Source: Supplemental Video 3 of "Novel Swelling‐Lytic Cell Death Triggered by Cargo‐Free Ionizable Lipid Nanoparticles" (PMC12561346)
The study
The authors make lipid nanoparticles that carry no cargo (ipLNP), built from the ionizable phospholipid IP9, the helper lipid DDAB, cholesterol and DMG-PEG2000. They add them to cultured cell lines and study how the cells respond.

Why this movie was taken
It is one of three time-lapse recordings, each of a different cell line (B16F10, 4T1 and DC2.4). By its number and the text this one should be DC2.4, an immortalized mouse dendritic cell line; the frames carry no cell-line label. Cells were seeded overnight in a 96-well plate, then ipLNP (IP9 5 µg/mL) and SYTOX Green were added together. Single panel: bright field in grey, overlaid with SYTOX Green in green, a DNA dye that cannot enter cells with an intact plasma membrane. Images were taken every 10 min on a high-content imager at 37 °C and 5% CO2. The printed clock runs from 0 h 0 min to 16 h 30 min. No scale is given.

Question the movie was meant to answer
Do cell shape and plasma membrane integrity change after ipLNP is added, and if so, how and when?

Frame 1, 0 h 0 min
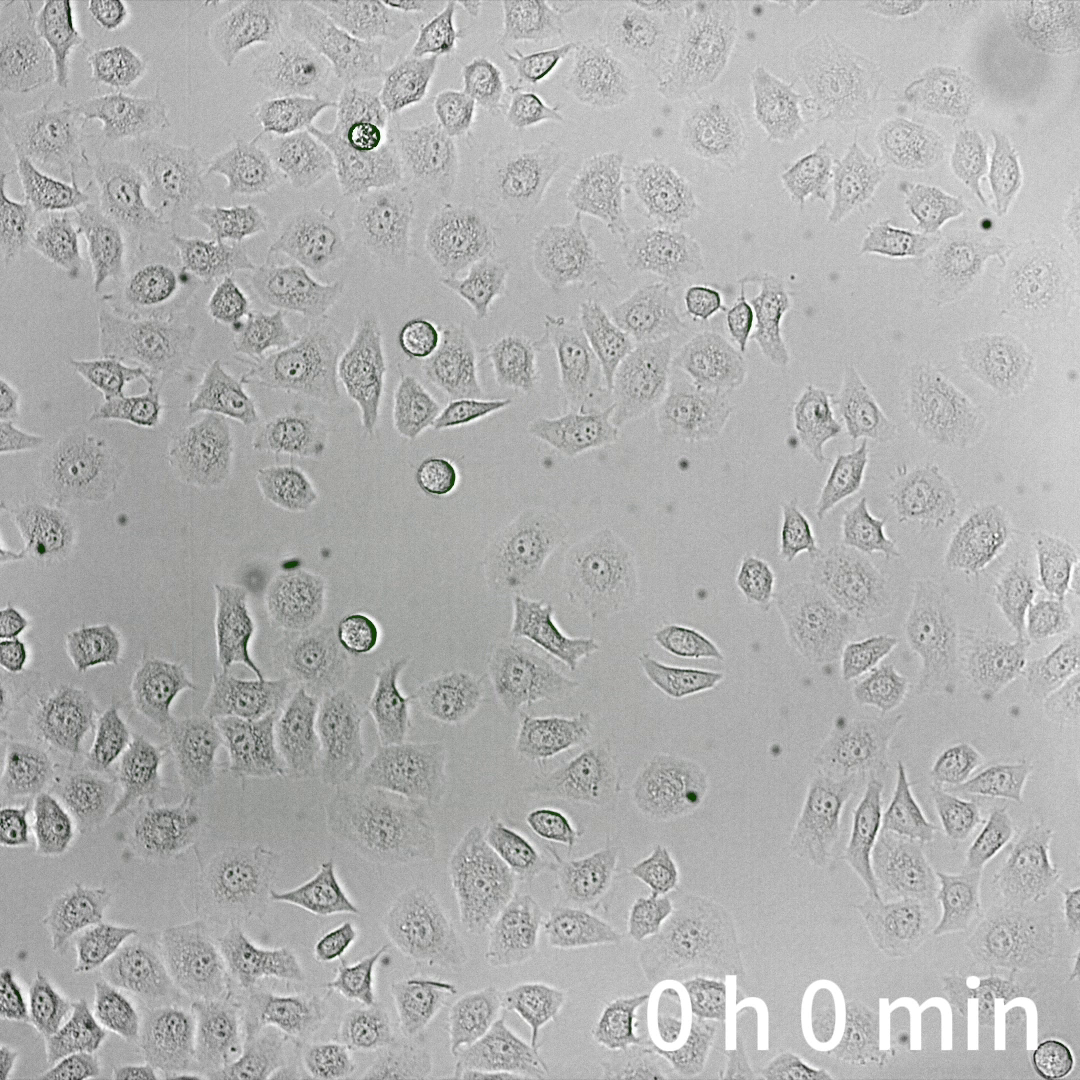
These are probably DC2.4 cells, an immortalized mouse dendritic line whose parent cell type samples its surroundings by endocytosis. Each cell keeps its shape through an actin cytoskeleton anchored to the substrate, and its ion balance through an intact plasma membrane and working pumps. The cargo-free nanoparticles test whether the lipids alone disturb this. In other work, such particles are endocytosed, and ionizable lipids gain charge as endosomes acidify and can disrupt the endosomal membrane; DDAB is permanently cationic and could also act on cell membranes directly. SYTOX Green reports the outcome: it fluoresces on DNA only after the plasma membrane becomes permeable. Cell shape adds the route, since shrinkage with blebbing would suggest apoptosis and swelling would suggest lysis.

At the start, the population looks healthy. Most cells are flat and well attached, polygonal or spindle-shaped, some with tapered extensions, and many show nuclei with distinct nucleoli. No nucleus shows clear SYTOX staining, so nearly all membranes exclude the dye. The few round, refractile cells are probably in mitosis or loosely attached; one with coarse, clumped contents may already be dying. They give a small background of rounding against which any response to the particles must be judged.

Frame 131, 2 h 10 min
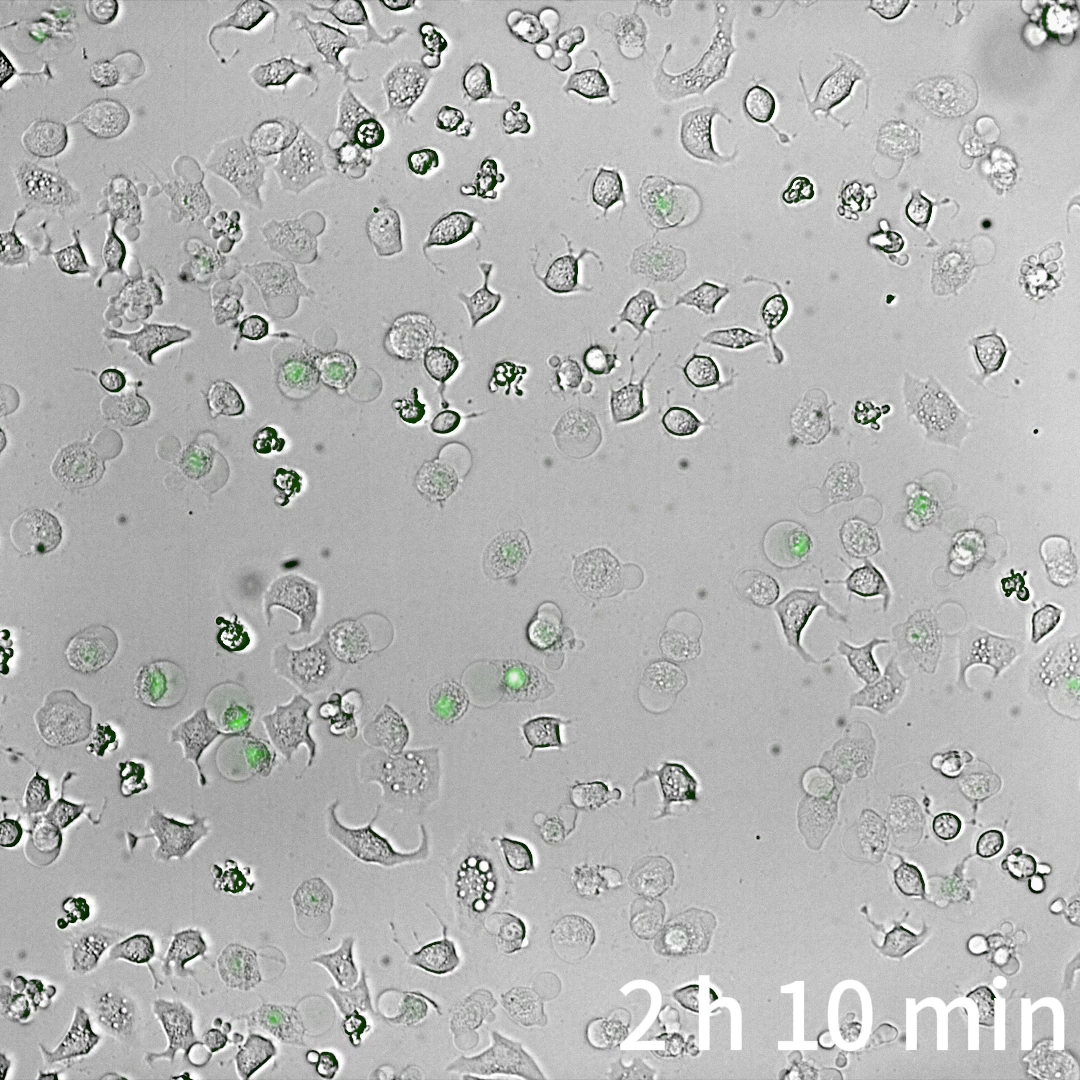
The population is dying in stages and by more than one route. Flat cells begin pulling in their edges by about 20 min and draw out thin retraction fibres by 1 h, probably as actomyosin contracts and adhesions release. Isolated cells become tight, blebbing clusters from 40–50 min and many do so after 1 h; these clusters still exclude SYTOX (the dark rims are overlay on refractile edges), so in them shape collapses before the barrier does.

The first membranes to fail did not take that route. A round, refractile cell paled and carried a balloon by 1 h, and one flat cell, still spread at 1 h, put out balloons at 1 h 10 min and took up SYTOX at 1 h 20 min, with no cluster between. By 2 h 10 min some clusters have also swollen around stained nuclei, while many balloons surround nuclei with little or no stain, so swelling usually precedes dye entry.

Contraction then lysis could reflect caspase-cleaved gasdermin E; direct swelling could reflect lipid damage to membranes. The delay argues against immediate detergent-like lysis. Large vacuoles in a few cells, visible by 40 min, may be swollen endosomes.

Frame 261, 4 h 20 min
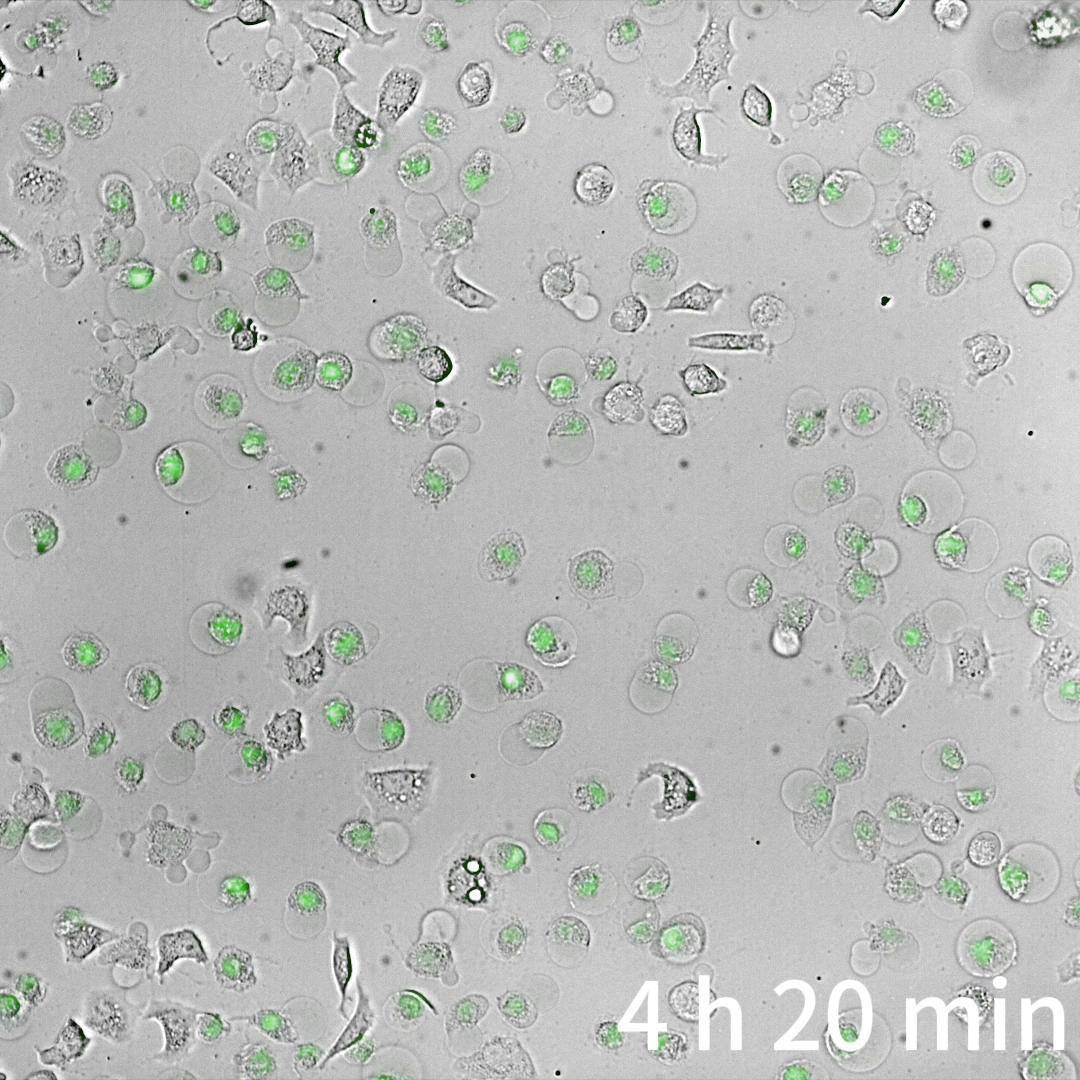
Membrane failure has now spread to most of the population, with about 70% of the nuclei that will eventually stain already stained, and each cell moves quickly once it commits. One long-horned, attached cell kept its shape until 3 h 10 min, was a blebbing cluster at 3 h 30 min, swelled by 3 h 50 min and was SYTOX-stained with a balloon by 4 h 20 min. Most earlier clusters have likewise swollen and stained rather than scattering as apoptotic bodies, supporting contraction followed by lysis.

Other cells balloon with no cluster seen, and several remain unstained. Ions and water probably enter before the leak admits detectable dye; in macrophage pyroptosis too, swelling starts about 13 min before SYTOX entry (PMC6294780), so the lag does not exclude gasdermins.

Early retraction is not always a commitment to die. One cell that had shrunk to a small body on a tail by 2 h regained a broad lamella and a clear nucleus by 4 h, and two polygonal neighbours stretched into attached spindles from 2 h 50 min. In the strongly vacuolated cell, adjacent vacuoles merged between 2 h 20 min and 2 h 40 min, leaving a few large ones, without clear SYTOX entry.

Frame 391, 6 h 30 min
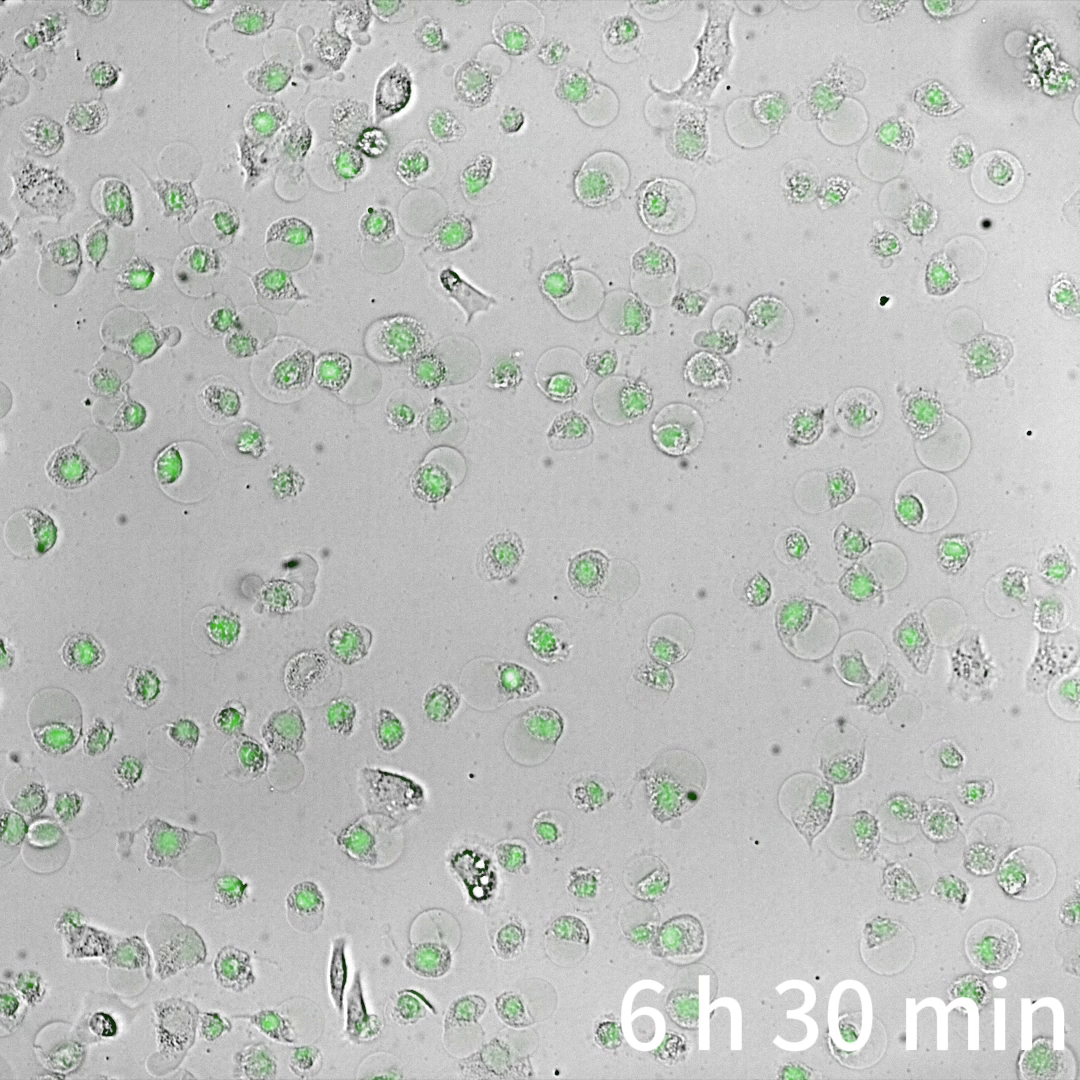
The late-responding cells are now dying too, so SYTOX staining covers nearly the whole population, and the staggered timing looks more like delayed commitment than lasting resistance. Two attached neighbours show that the route varies. One held its shape until 5 h 20 min, rounded by 5 h 30 min, was a blebbing cluster at 5 h 40 min, ballooned by 6 h and then stained; the other swelled and paled without a visible cluster and still lacks clear stain. A crescent-shaped cell likewise flattened and lost contrast by 5 h, before a balloon and nuclear stain appeared. Water entry probably dilutes the cytoplasm before detectable dye gets in, so visible contraction is not obligatory, though a brief phase could be missed.

Several balloons on stained cells have collapsed or vanished, probably by membrane rupture, leaving compact remnants. A few spindle and flat cells still exclude SYTOX; in one, the granular cell body has drawn into a tight disc since 6 h while a thin skirt stays attached. The strongly vacuolated cell also excludes dye and keeps its few large vacuoles, one of them shrinking, so the vacuoles have stopped merging and are slowly losing volume.

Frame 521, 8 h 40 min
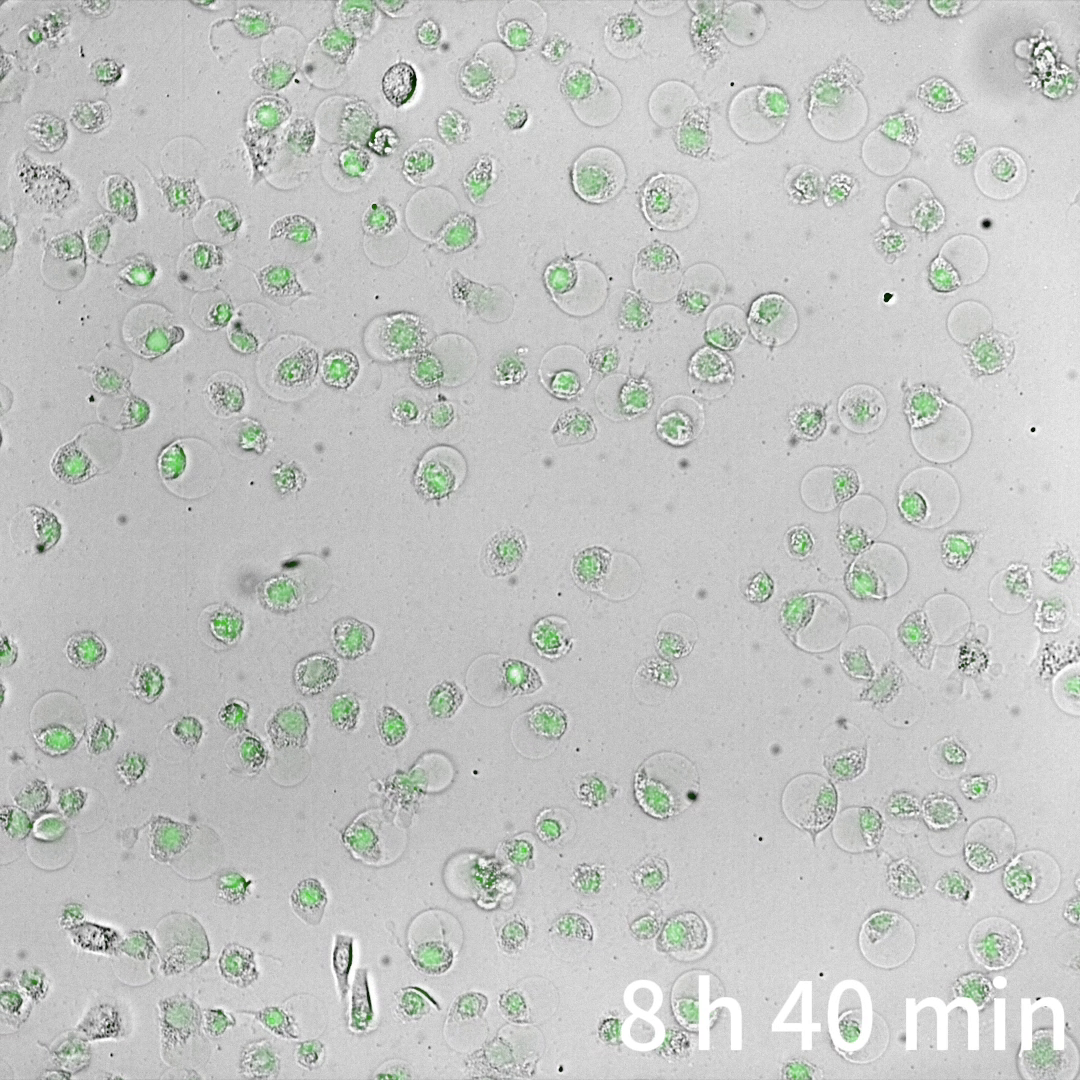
The last resistant cells are now taking the same route, while most of the population is already dead and changes little. Four cells that were attached and unstained at 6 h 30 min, including a spindle cell and the strongly vacuolated cell, became blebbing clusters by 6 h 50 min. Three paled within about 20–40 min, probably as water entered, then formed balloons. Dye lagged: in two of them clear SYTOX signal built up only from about 7 h 50 min to 8 h 20 min and was diffuse, spreading beside the body rather than outlining a nucleus, while the spindle cell stains only faintly. Chromatin in such late cells may be dispersing. The vacuolated cell stayed contracted longer, its blebs swelling by 7 h 30 min before patchy stain appeared, so vacuolation accompanied delay, not escape.

One late cell reversed its contraction. Its granular body, a tight dark disc at 6 h 30 min, loosened from 6 h 50 min and had flattened again by 8 h 20 min, unstained, so compaction alone does not commit a cell to lysis. Another is contracted on retraction fibres. Many older balloons persist around stained nuclei, so a permeable membrane can remain as a shell. Two spindle cells have shortened and still show no clear nuclear stain.

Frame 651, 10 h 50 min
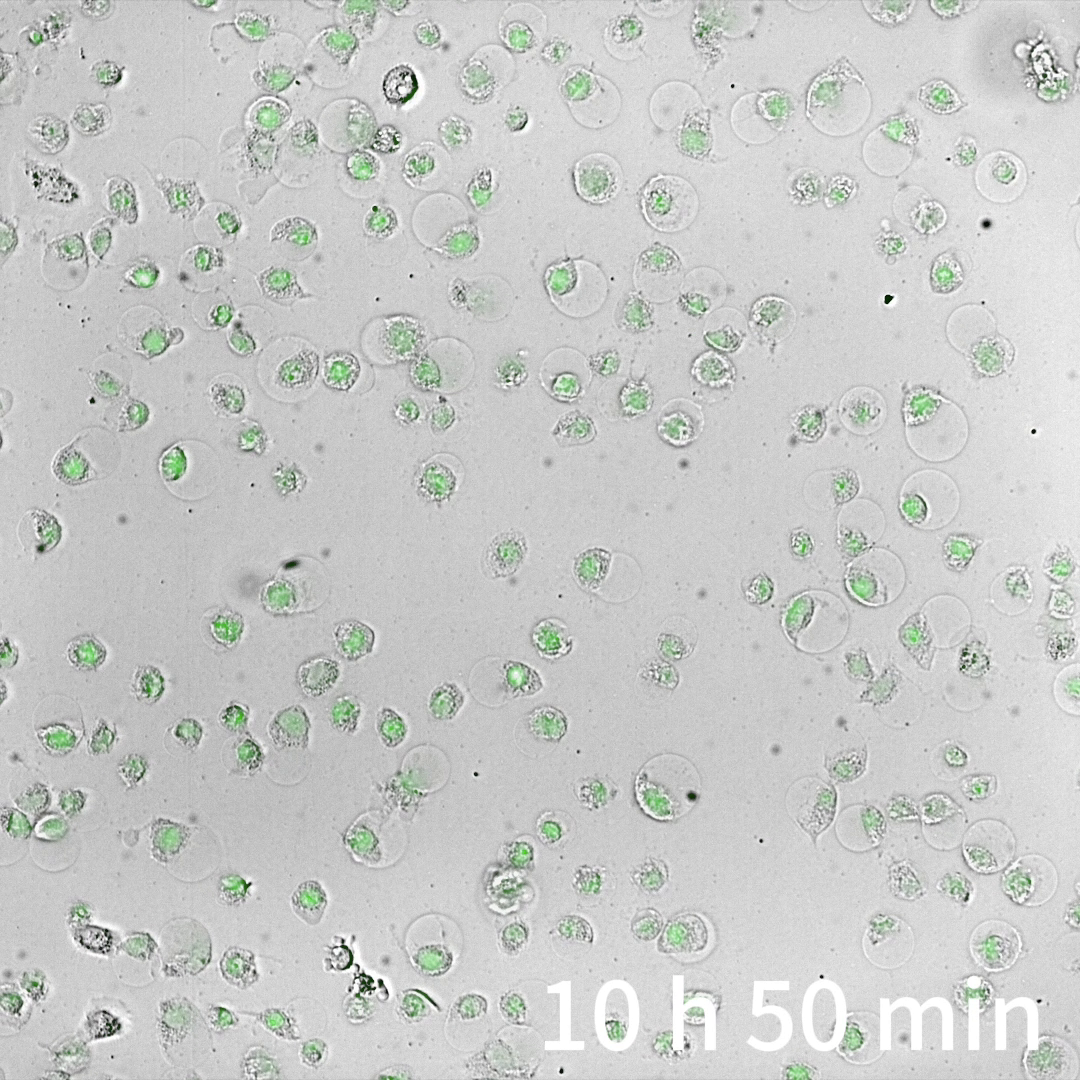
The population is nearly at its endpoint, and the clearest new deaths are in the two shortened spindle cells. Both stayed elongated and attached through 10 h 20 min, then collapsed into neighbouring blebbing clusters by 10 h 50 min. Ten hours of survival followed by collapse within half an hour again suggests a threshold, perhaps accumulated lipid or organelle damage that finally triggers contraction. Neither cluster shows clear nuclear SYTOX stain, so shape again fails before a detectable dye leak.

The contracted cell on retraction fibres now has a pale balloon, consistent with water entry after contraction. Among dead cells, several balloons have disappeared or shrunk while their stained nuclei remain in place; the membrane shells are probably rupturing or resealing at smaller volume, with chromatin held in the residual cell body. Most other corpses barely change. A few granular or refractile cells still lack clear nuclear stain, but some have contracted, so dye exclusion alone does not show they are healthy.

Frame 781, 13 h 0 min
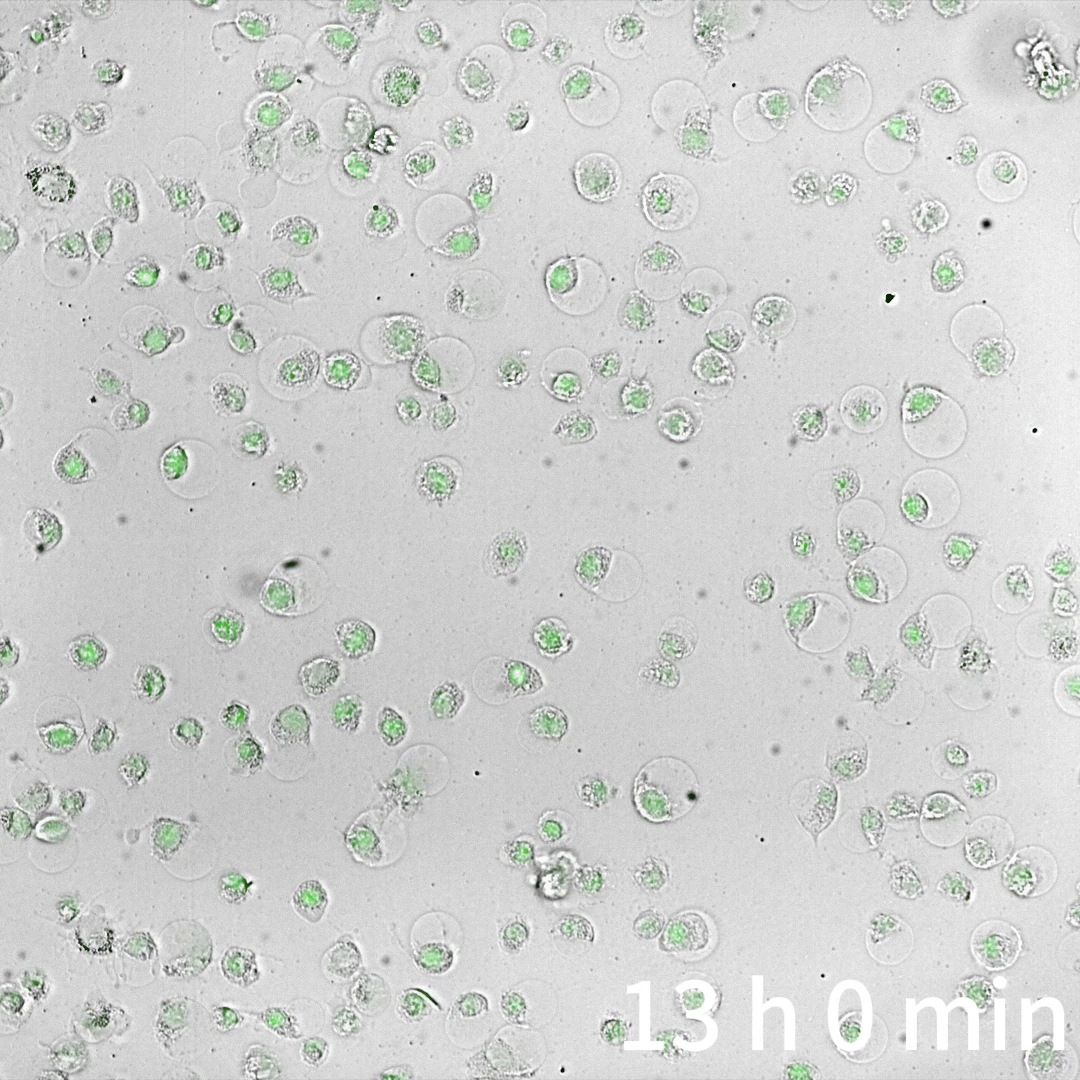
The last holdouts are now losing their barrier, and little living material remains to respond. The two spindle cells that contracted at 10 h 50 min have swollen in sequence: one paled by 11 h 10 min, its neighbour by 11 h 30 min, leaving rounded bodies with thin balloons. Neither shows clear SYTOX stain even at 13 h. Water entry therefore again follows contraction, but the missing stain need not mean a small leak, since degraded or dispersed DNA would also bind little dye.

The cell that had compacted and flattened again now died by the usual route: still attached at 11 h, it was a blebbing cluster from 11 h 10 min to 11 h 40 min and had swollen by 12 h. A round, refractile cell, dark and unstained at first, blebbed and lost contrast by 11 h 30 min and stained from about 11 h 50 min, so some rounded cells had kept their barrier for hours. Two granular cells have also paled and swollen with little stain. The coarsely clumped round cell present since 0 h has only now changed shape, still without nuclear stain. Elsewhere, stained corpses barely move. The refractile clump among them is the former vacuolated cell, which has detached and is shifting, probably passively.

